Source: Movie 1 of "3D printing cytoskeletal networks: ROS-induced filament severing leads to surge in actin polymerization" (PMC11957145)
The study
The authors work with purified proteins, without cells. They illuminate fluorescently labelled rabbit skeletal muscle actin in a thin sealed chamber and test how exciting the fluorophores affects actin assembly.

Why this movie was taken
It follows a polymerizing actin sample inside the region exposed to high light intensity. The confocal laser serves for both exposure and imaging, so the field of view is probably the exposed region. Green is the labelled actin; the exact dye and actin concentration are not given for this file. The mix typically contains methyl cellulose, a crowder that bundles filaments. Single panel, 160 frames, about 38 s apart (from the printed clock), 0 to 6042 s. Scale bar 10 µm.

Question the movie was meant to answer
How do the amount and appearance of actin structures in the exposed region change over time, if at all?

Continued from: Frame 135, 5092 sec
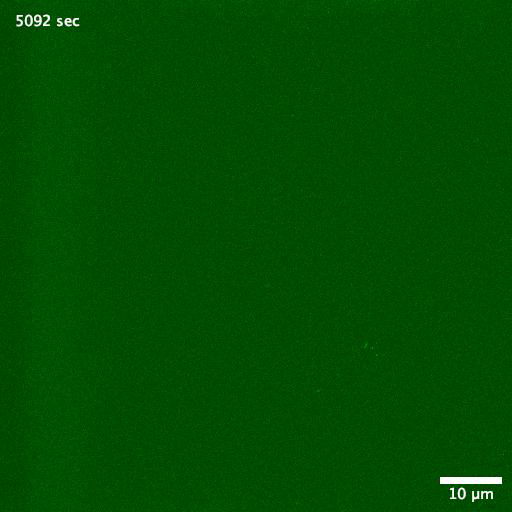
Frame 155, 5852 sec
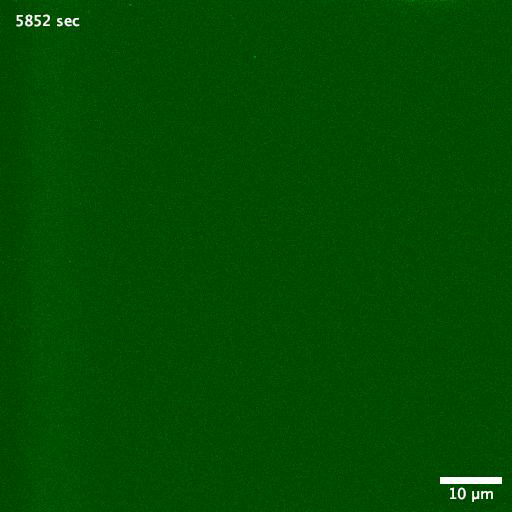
Actin in the exposed field stays disassembled: no filament or bundle reappears between 5092 and 5852 s, about 17 minutes after the last stub at the border was lost. The small cluster of specks seen at 5092 s is gone by 5206 s, and only isolated, transient dots or small clumps follow, probably drifting debris or fragments.

The haze persists with little further dimming, so labelled actin is still present, yet it does not rebuild polymer. Some of that haze has probably exchanged with solution outside the exposed area, so it need not be the same actin that disassembled. In the first half-hour actin in this same field nucleated and grew, so assembly is no longer favoured under these conditions. Light-damaged subunits that cannot assemble, continued severing of any new filaments, or too little free actin would explain this, but ATP depletion or a general ageing of the sample is not excluded without an unexposed control.

A faint bright sliver at the upper border at 5852 s may be the edge of a bundle just outside the field. If so, polymer survives beyond the exposed area, favouring a local light effect, but too little of it is visible to be sure.

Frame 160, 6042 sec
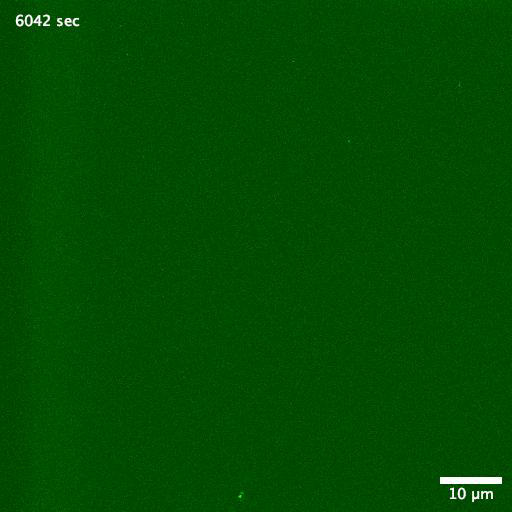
Actin in the exposed field stays disassembled to the end of the movie, with no filament or bundle reappearing by 6042 s. The haze remains nearly constant, so labelled protein persists without rebuilding polymer, and the loss now looks lasting under continued illumination.

The only newcomers are two bright clumps, about 1 µm across, first seen at 5966 s. One shifts roughly 5 µm by 6004 s and is gone by 6042 s. The other moves a few micrometres in from the lower border and then nearly stops. They arrive already compact and sprout nothing, so they are probably drifting aggregates or bundle remnants rather than nuclei.

The sliver at the upper border is no longer distinct, so it adds little evidence for polymer surviving outside. Overall, actin assembled, bundled and then disassembled. Cumulative photodamage that destabilises filaments and disables subunits is the most plausible cause, but only an unexposed region could exclude ATP depletion or ageing.

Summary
Purified actin assembles without cellular regulators: monomers nucleate slowly, filaments elongate, and crowding by methyl cellulose, if present as usual, packs them into bundles. At 0 s labelled actin was an even haze with scattered puncta. A first probable filament was faint from about 570 s and clear at 760 s, and filaments were widespread by about 1064 s. They formed a swirling, nematic-like layer whose gain slowed by about 1790 s. It looked clearest around 1862 to 1900 s, partly through a sudden focus-like step, then faded while keeping its orientation. From roughly 2200 s, dense spindle-shaped bundles lengthened, flexed, splayed and probably joined end to end, although tilting through focus makes many lengths uncertain. The fine layer was nearly gone by 3648 s and had essentially vanished by 3990 s. From about 3690 s bundles frayed, broke into pieces and shrank. No dense bundle remained in the interior by 4332 s, and the last stub at the upper border was gone by 4826 s. Only haze and transient specks followed, to 6042 s. Light-driven damage that severs or destabilises filaments and disables subunits is the most plausible cause, but this is an inference.

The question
Visible actin structures in the exposed region rise, change form and then disappear. They go from haze (0 s) to a dense fine layer (1672 s), then to a softening layer with spindles (2584 s), sparse bundles over a nearly faded layer (3344 s), and haze without resolvable polymer (6042 s). Overall brightness follows the same course, rising about 1.6-fold by 1900 s and ending slightly below its starting level. The movie answers this descriptive question clearly. It answers only partly whether polymer mass follows, because immobile puncta also fade without blurring, which suggests bleaching, and focus shifts at least once. Breakage of bundles is better evidence for real loss than dimming is. In another movie of the study filaments lose contrast within about a minute while stuck puncta keep their brightness, so filaments can vanish without bleaching. The present movie does not show that light causes the loss, since no unexposed region is included and ATP depletion or ageing remains possible.

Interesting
1. Fine filaments stay brighter along the upper and lower borders as the interior fades (2584, 3344 s); the upper border holds while the interior already weakens at 2166 s. Fresh actin may diffuse in from unexposed solution. Moderate confidence; the side borders do not show it, so uneven illumination could contribute. Test by varying the size of the exposed area and imaging beyond it at low light.

2. Dense spindles grow while the fine layer fades, and some outlast it. In other work actin limited to about 1 µm filaments forms isolated bundle clusters instead of networks (PMC4364982), so light-shortened filaments may pack into spindles here, or bundling may protect them. The timing is clear, the cause is a guess. Test with pre-sheared filaments in the dark, with and without methyl cellulose, and compare loss rates of bundled and single filaments.

3. The layer keeps its orientation pattern while it fades, but late bundles break and curl. This suggests thinning in place by severing or subunit loss rather than flow or collapse. Moderate confidence, because bleaching could contribute to the layer's fading. Test by tracking sparse filaments labelled with a second dye, with z-stacks and an oxygen scavenger.

